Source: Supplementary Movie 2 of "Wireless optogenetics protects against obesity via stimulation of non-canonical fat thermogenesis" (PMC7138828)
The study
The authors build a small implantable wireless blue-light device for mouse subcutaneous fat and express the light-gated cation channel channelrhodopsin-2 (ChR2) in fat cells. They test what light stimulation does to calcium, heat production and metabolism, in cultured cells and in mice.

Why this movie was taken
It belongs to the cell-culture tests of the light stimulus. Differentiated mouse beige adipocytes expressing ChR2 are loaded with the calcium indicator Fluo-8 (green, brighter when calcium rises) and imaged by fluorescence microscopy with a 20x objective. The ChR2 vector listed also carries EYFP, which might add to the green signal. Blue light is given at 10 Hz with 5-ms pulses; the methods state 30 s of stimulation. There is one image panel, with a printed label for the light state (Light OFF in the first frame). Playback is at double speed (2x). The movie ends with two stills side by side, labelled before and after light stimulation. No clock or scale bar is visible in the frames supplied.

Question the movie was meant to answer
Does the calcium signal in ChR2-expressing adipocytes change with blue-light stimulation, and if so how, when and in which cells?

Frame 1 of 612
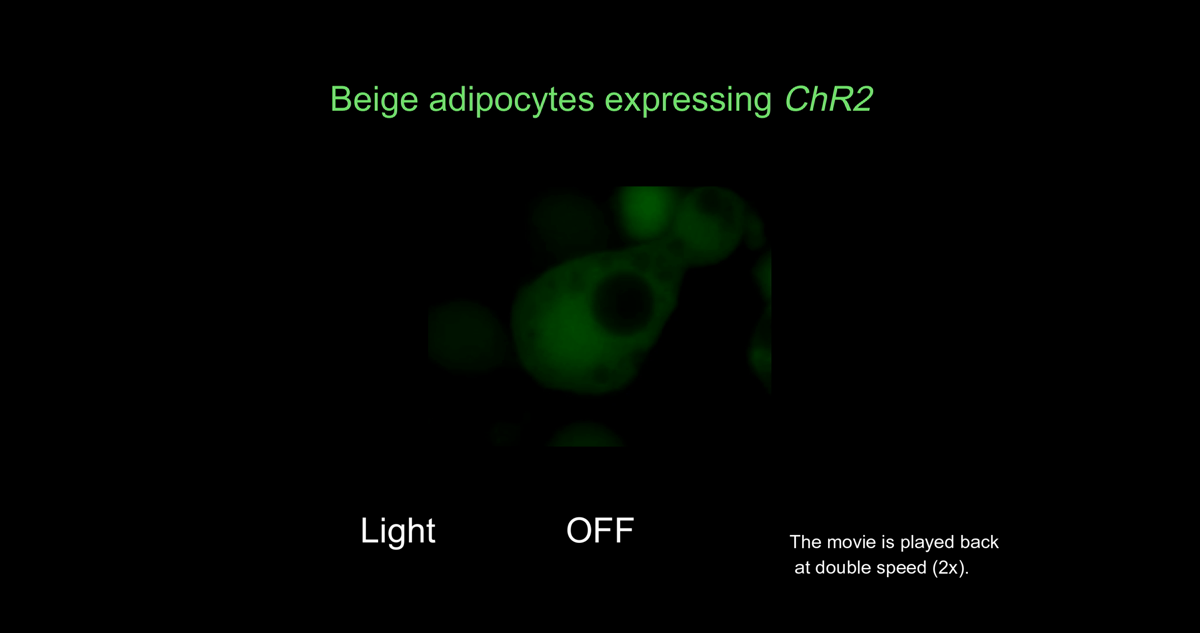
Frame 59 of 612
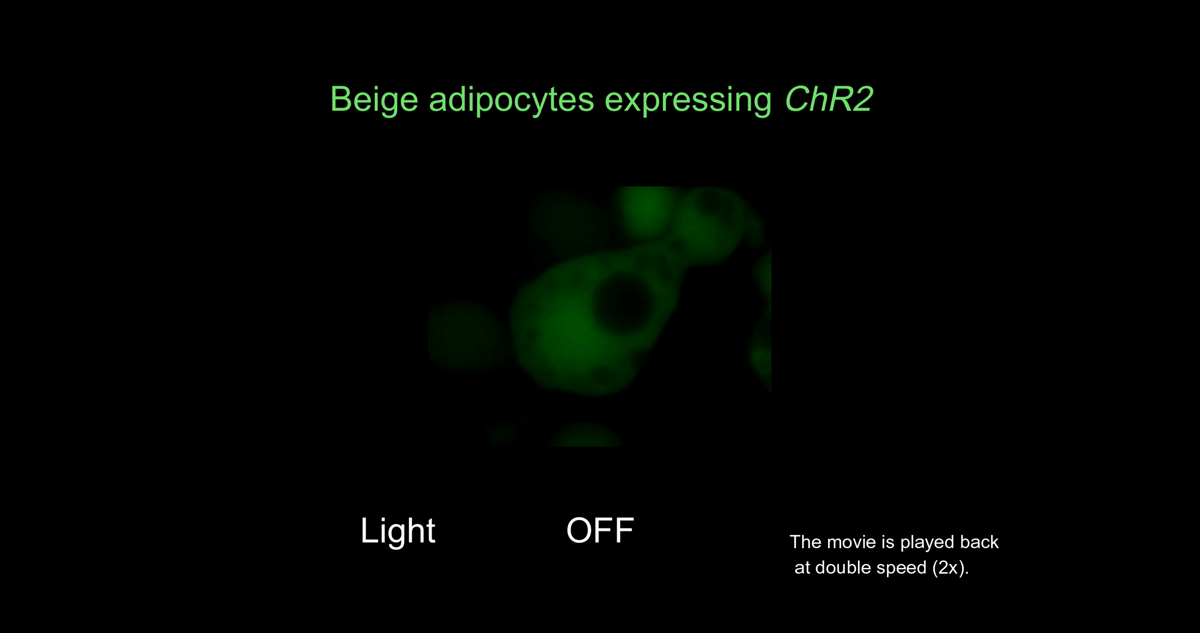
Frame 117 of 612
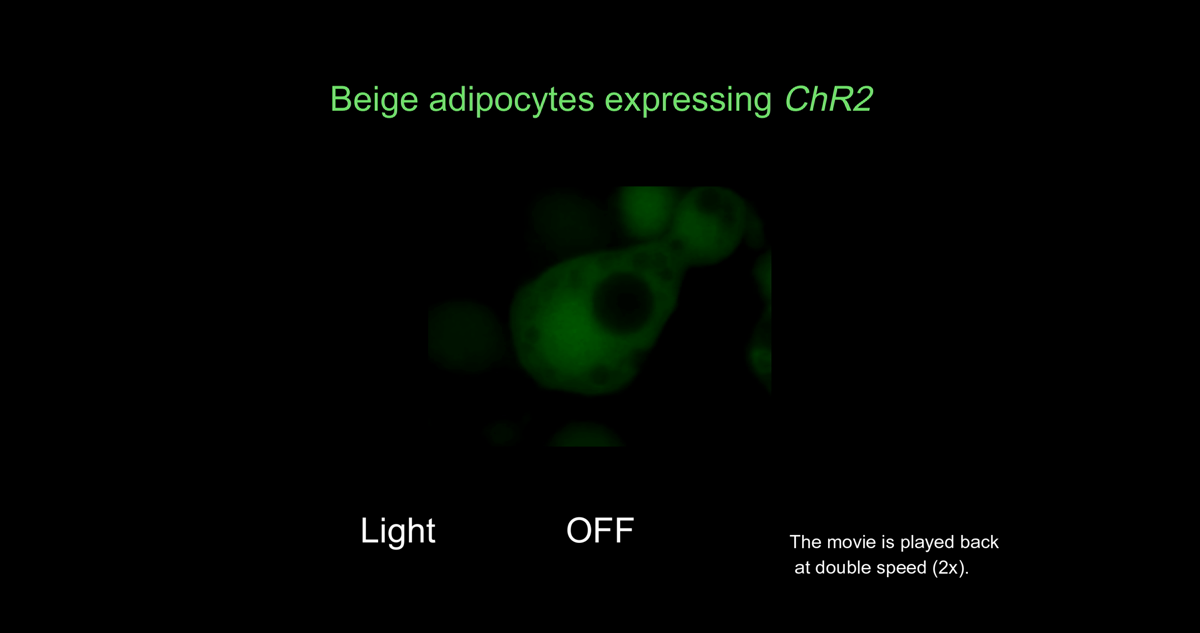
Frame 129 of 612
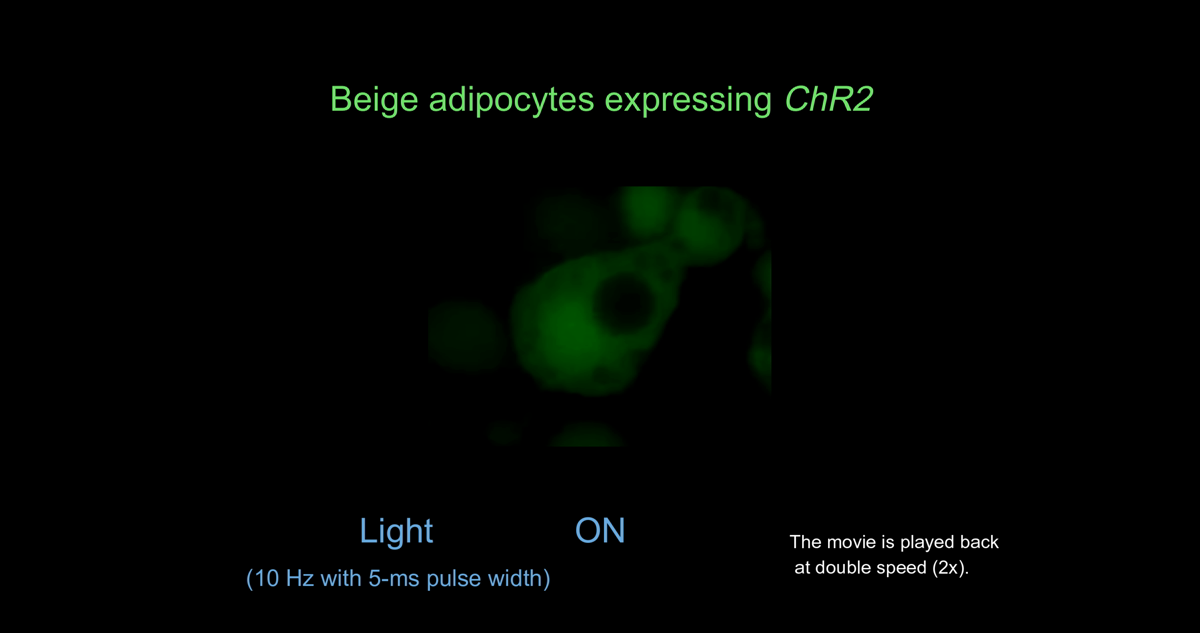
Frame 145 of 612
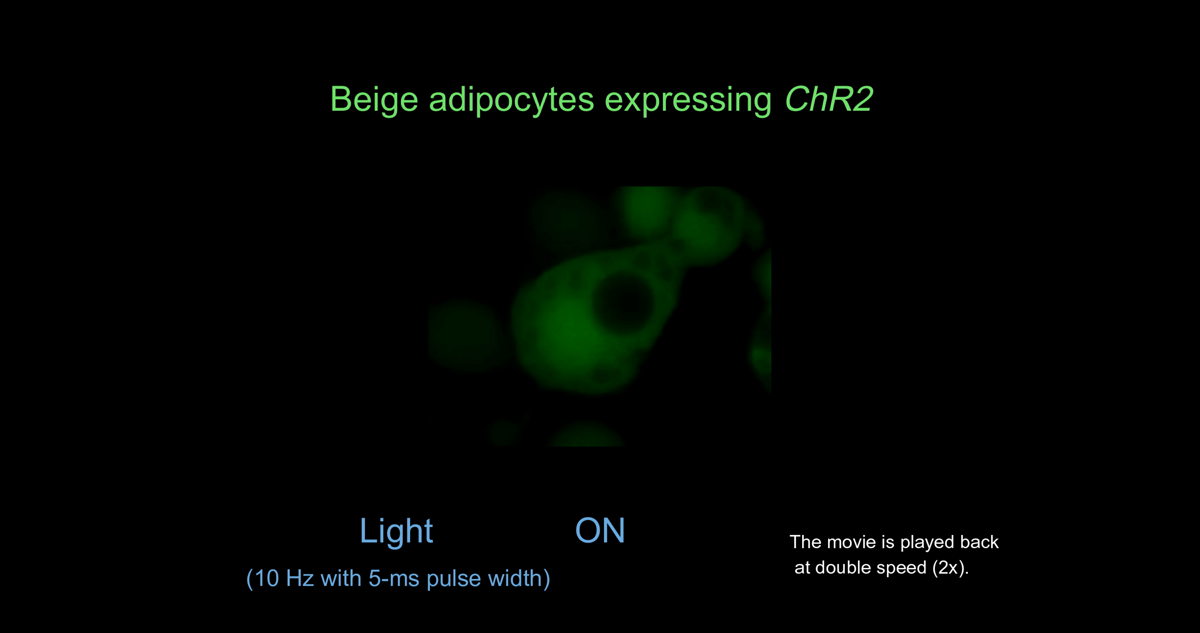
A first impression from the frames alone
The sustained Fluo-8 rise starts with the light OFF and does not steepen when the pulses begin. Seen: both cells brighten steadily across the OFF sheets (about one fifth by frame 117). The central cell continues at a similar pace after the label turns ON near frame 127, then levels near frame 360. There is no step, spike or wave at onset. Established: Fluo-8 excitation overlaps ChR2 activation. Inference: either the imaging light is already driving ChR2, so the OFF period is not a true rest, or the rise is unrelated to ChR2 (focus, temperature, dye handling). If imaging alone holds some ChR2 open, a 5-ms, 10 Hz train may add little, which would explain the absent step.

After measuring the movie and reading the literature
Main fat cell brightens before light pulses start
In this one movie, 7 of 8 measured fat cells are already brightening before the blue pulses start, and the largest cell keeps the same slope when they begin, so the "light off" period is not a stable resting baseline; why is untested.

This is one movie, and it cannot test cause: it has no imaging-only run, no lamp-power series and no ChR2-negative cells in view.

What is seen: 7 of 8 measured cells or cell parts already brighten during the OFF period; one falls. The large central cell gains 17%. Its slope is 10.6 grey levels per 100 frames before and 10.2 after the label changes, with no step, and injected slope changes were recovered with 3.4% scatter. "No steepening" is clean only there, 1 of 8. In a short window 5 of 8, including the neighbour, turn up slightly at onset; similar or larger changes occur at other times, but upturns are commonest at onset. So the pulses may add a little. Over longer windows the neighbour slows. Outline, position and sharpness are stable.

The first reader missed brief whole-field flashes: 16 of 168 kept ON frames, 0 of 63 OFF. They are LED light exciting the dye and confirm the label. The closing "After" still is one of them (frame 353), so it shows a 2.17-fold rise where the steady signal rose 1.50-fold.

Why an early climb? Imaging used 470/40 nm light, which ChR2 absorbs. In Fig. 1h ChR2 cells climb before the pulses at about their later rate and vector cells do not. In the noradrenaline assay, run without LED, baselines are flat or fall slightly in 3 of 3 genotypes. In Fig. 1f, 1, 10 and 20 Hz give nearly the same first 12 s. I put imaging-light activation at about 55%. Against it, Fig. 1d,f baselines are flatter, later responses depend on pulse width and frequency, and cells here turn up at onset. The dose estimate from flash size depends on unknown exposure, shuttering and gamma. The main rival is the switch from calcium-free to 1 mM calcium buffer before the assay, weakened by the same controls; culture-to-culture drift is another.

The paper plots the climb (Fig. 1h,j,k) without discussing it in the passages read. Opsin activation by sensor excitation is known; the nearest paper opened is PMC5476805, with melanopsin. What remains is a new instance of a familiar confound plus a flash-inflated still. The ChR2-versus-vector difference stands; Movie 2 alone does not show that the pulses start the rise.

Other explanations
(a) Calcium re-addition: calcium-free loading buffer is replaced by 1 mM CaCl2 before the assay. FOR: smooth climb indifferent to the LED, different phases per cell. AGAINST: Fig. 1h vector cells do not climb, and Supp. Fig. 3a baselines do not; delay after the switch is not stated. About 18%.
(b) ChR2-independent blue-light or dye-handling effect. FOR: cannot be excluded in one movie. AGAINST: same two controls. About 10%.
(c) Focus, drift, lamp or display ramp. AGAINST: stable edges and position; 1 of 8 falls while 7 rise. About 3%.
(d) Mislabelled onset. AGAINST: flashes begin exactly at 127, 0 of 63 before. About 2%.
(e) Spontaneous or baseline drift that differs by culture. FOR: Fig. 1d,f baselines are flatter than 1h,j, so the pre-light climb varies between experiments. AGAINST: group means climb in several ChR2 panels. About 12%.
(f) Scattered light from the central cell for dim neighbours: does not explain their late rise, since left dim, upper dim and right edge rise 13-25 %F0/100 frames while the central cell is at -2.4.

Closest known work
Nearest opened: PMC5476805 (passages): says a sensor needing continuous excitation will likely stimulate the opsin, and infers that dim excitation light quickly sparked calcium flux in GCaMP6s cells with melanopsin. Same: baseline contaminated by imaging light. Differs: melanopsin, other cells.
PMC7138828 (source, opened): plots the climb, does not discuss it.
PMC3586699 (passages): GCaMP excitation overlaps ChR2 and is usable only when dim. Same principle; other indicator and cells.
PMC10635576 (passages): review summarising the source; does not raise it in passages returned.
PMC6466639 (listing only): crosstalk-free readout of Chronos.
Left as new: only that this adipocyte dataset has a pre-pulse climb, and that its "After" still is a flash frame. None of the searches (18, 19, 22, 28-30) found either reported.

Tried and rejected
Focus/drift, lamp ramp, saturation and wrong label tested and rejected. Spikes tested as calcium events and rejected. Placebo-knot and block-bootstrap test run: it narrowed my first claim, since 5 of 8 cells turn up slightly at 126 and the neighbour's "no steepening" depends on the window. Scatter from the central cell rejected for the late dim-cell rise. LED-versus-imaging dose estimate kept only as weak support. Frame rate unknown, so no movie slopes in seconds.

